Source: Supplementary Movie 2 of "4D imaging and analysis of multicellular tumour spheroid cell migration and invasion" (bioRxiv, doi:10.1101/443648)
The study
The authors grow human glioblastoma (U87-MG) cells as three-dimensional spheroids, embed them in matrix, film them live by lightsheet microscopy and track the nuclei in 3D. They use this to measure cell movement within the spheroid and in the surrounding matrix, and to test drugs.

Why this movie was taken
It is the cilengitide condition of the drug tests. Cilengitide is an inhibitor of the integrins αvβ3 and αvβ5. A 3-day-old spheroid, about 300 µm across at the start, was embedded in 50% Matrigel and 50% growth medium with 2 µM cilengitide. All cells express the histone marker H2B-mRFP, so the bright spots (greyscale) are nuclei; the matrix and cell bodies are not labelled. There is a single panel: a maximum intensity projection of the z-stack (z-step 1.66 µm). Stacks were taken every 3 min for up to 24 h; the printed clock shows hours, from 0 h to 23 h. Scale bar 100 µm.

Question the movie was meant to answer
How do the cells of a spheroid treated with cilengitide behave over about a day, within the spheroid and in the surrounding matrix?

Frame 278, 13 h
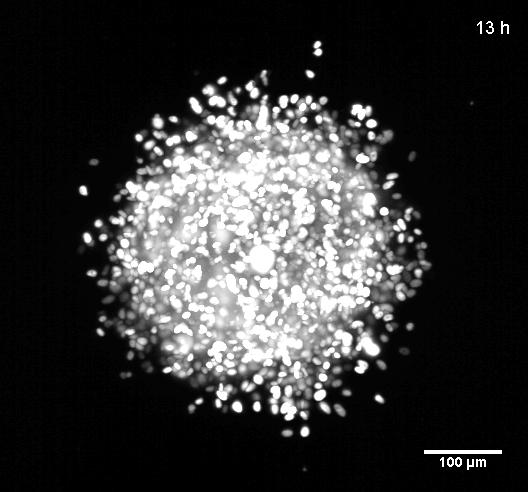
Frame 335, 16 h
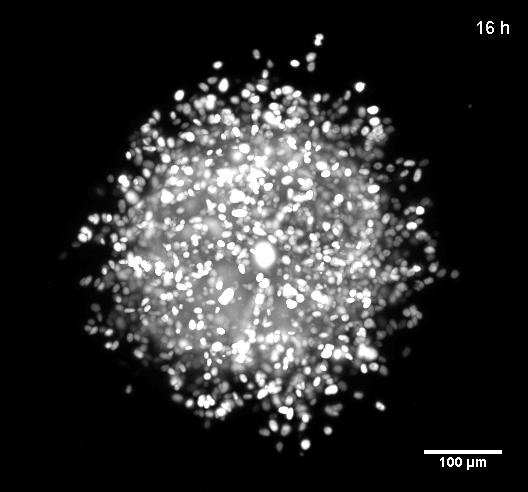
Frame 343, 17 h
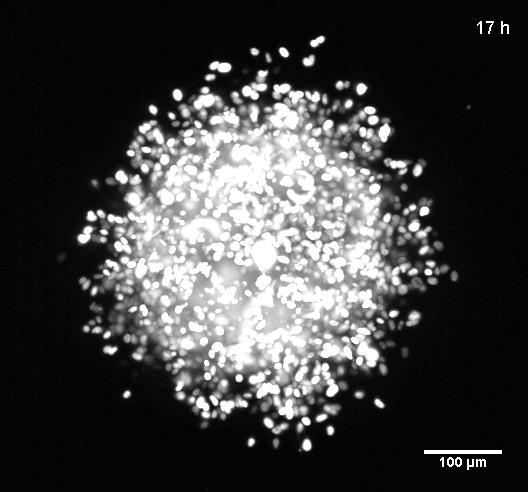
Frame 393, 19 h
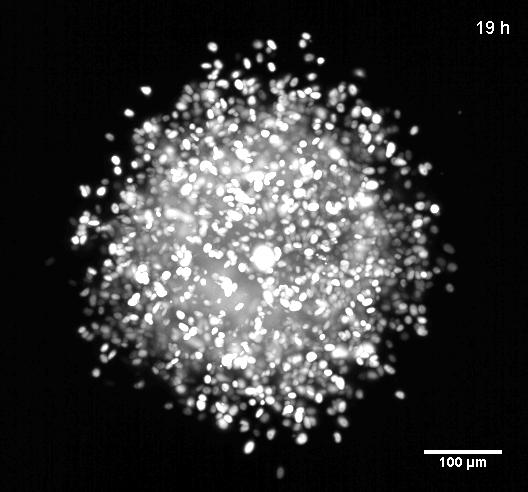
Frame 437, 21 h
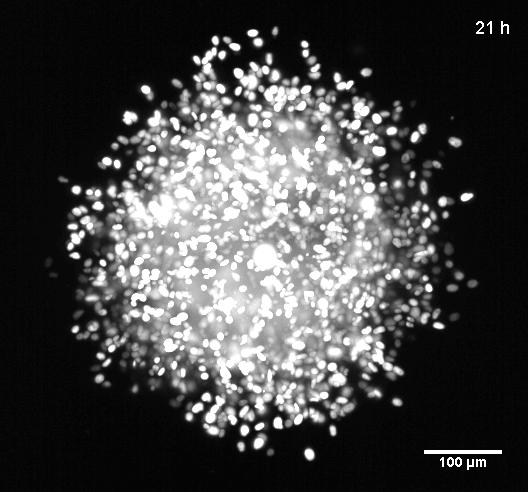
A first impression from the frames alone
A hazy deep body seems to travel outward, becoming a crescent, then a streak, then a strip. Seen: a blurred glow sits left of the central body at about 13 h. It shifts left over frames 288-335, and a saturated crescent lies on the same course at frame 343. A compact blob follows at 370, a radial streak at 393-411, a broad patch at 425-438, and a strip turned across the radius at 452-480. The patch moves roughly 45 µm between frames 370 and 437, then nearly stops. If the glow is the same object, the whole path is about 80-90 µm, near 10 µm/h, faster than the mean front. The notes treated the crescent and the later patch as separate transient alignments. Inference: a cohesive cell group, or cells around a bright mass, may be moving through the packed tumour and rising into focus, then halting at the core-halo boundary. A similar faint glow near the same place at 4-7 h suggests it may have been parked there earlier. Identity across gaps of about 40 min is not proven.

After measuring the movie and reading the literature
A large blurred body travels outward through tumour
Inside one packed ball of brain-tumour cells, one large blurred bright body can be followed as it travels about 70 µm outward in under five hours, changes shape, stops near the edge and turns sideways; what it consists of cannot be told from this movie.

What cannot be tested comes first: a projection gives no depth, and clipping hides how many nuclei the body holds. 'Cohesive group rising into focus' therefore remains a guess. The automatic tracker also failed to hold the object, so its path is hand-guided.

What is seen is one body in one spheroid. In every frame from 289 to 433 a glow passes smoothly into a crescent, blob, rod and teardrop; later frames, viewed at intervals, show a patch, bar and strip. A radius-time plot has one long slanting band, and seven other bearings have none like it. The abrupt crescent at 337-338 is mainly a brightness jump of the whole image.

The body lies 58 µm from the centre at frame 301, moves nearly straight out at about 19 µm/h between 350 and 409, reaches 132 µm, and almost stops, inside the starting radius of about 160 µm. From 378 to 433 its axis lies within 24° of the radius; by 458-478 it is 42-80° away. The rod is about 40 µm long with two lobes at frame 388.

General expansion does not carry it. In ten half-hour windows, 203 nearby spots moved outward 0.6 µm on average and the body 7.0 µm; 3.4% of the spots did as well. The evidence has limits: fewer than half of local spots survived tracking, and a dozen interior long tracks drifted outward 6.3 µm in three hours, against the body's 56. The paper's pooled curves also shift outward.

A few cells together, or one giant cell, fit best. The chief rival is a single far-side nucleus smeared by overlying tissue. A crude test found close neighbours aligned with it in 7 of 14 frames, favouring that rival; a fuller test with rotated controls found no alignment (44°, random being 45°). The late turn at an almost fixed place also speaks against it, though merging with a neighbour could contribute. The 17AAG spheroid has a similar soft rod, almost stationary, so such bodies are not special to cilengitide, and spheroids do produce astigmatism and coma.

The paper does not describe the body, although Fig 5D shows the 17AAG rod. Persistent outward movement of U87 cells around spheroids is known, and giant U87 cells are known. What remains new is a single large body doing this inside. The search was short. The z-stacks would decide, and nothing here bears on the drug.

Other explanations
1. One ordinary bright nucleus on the far side, smeared by the tissue in front of it (0.3). For: featureless crescent and rod; a similar rod in the slow 17AAG spheroid; far hemisphere obscured in some data sets; sample-induced astigmatism and coma are leading aberrations in spheroids (PMC6789751); 7 of 14 frames with aligned close neighbours. Against: turn with little displacement; no shared axis in the fuller test, although those spots may lie nearer the lens. A real cell would still have moved.
2. Bright dead mass or debris pushed outward (0.06). For: another bright round body sits near the centre. Against: local spots scarcely move outward.
3. Unrelated nuclei lining up in projection (0.04). Against: continuity over 145 viewed frames and the single band. For: automatic tracking jumps.
4. Drift or display scaling as the cause of the movement (<0.02): spheroid centroid stable to about 3 px; brightness jumps are global.

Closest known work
Nearest: PMC9424244 (opened, passages): U87-MG spheroids in Matrigel, cells leave along the radius as a biased persistent walk. Same: line, gel type, persistent outward movement. Differs: individual cells in the matrix. Left as new: one large blurred body doing this inside the spheroid, then stopping and turning.
PMC9865596 (opened, passages): multinucleated giant U-87 cells, enriched by X-rays. Same: giant cells occur in the line. Differs: bulk scratch assay, no tracked giant cell in a spheroid.
PMC6789751 (opened, passages): aberrations in light-sheet imaging of spheroids; supports the optical rival.
PMC4649629 and PMC3972233 (abstracts only): aberration at depth; movement of nucleus or whole cell in glioma cells on patterns.

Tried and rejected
Automatic overlap tracking: drifted to neighbours. Haze map: too noisy. Edge-width test: uninformative under saturation; gave no evidence that the body is blurrier than nuclei. Counts of large opened bodies, 12-25 per frame, are probably mostly merged nuclei, so rarity is unmeasured. Automatic measurement of the 17AAG rod and scale bar failed; that repeat is by eye. First neighbour-axis test at 20-45 px was ambiguous (7 of 14 frames aligned) and was replaced by a wider test with five rotated controls. The 4-7 h glow could not be linked.

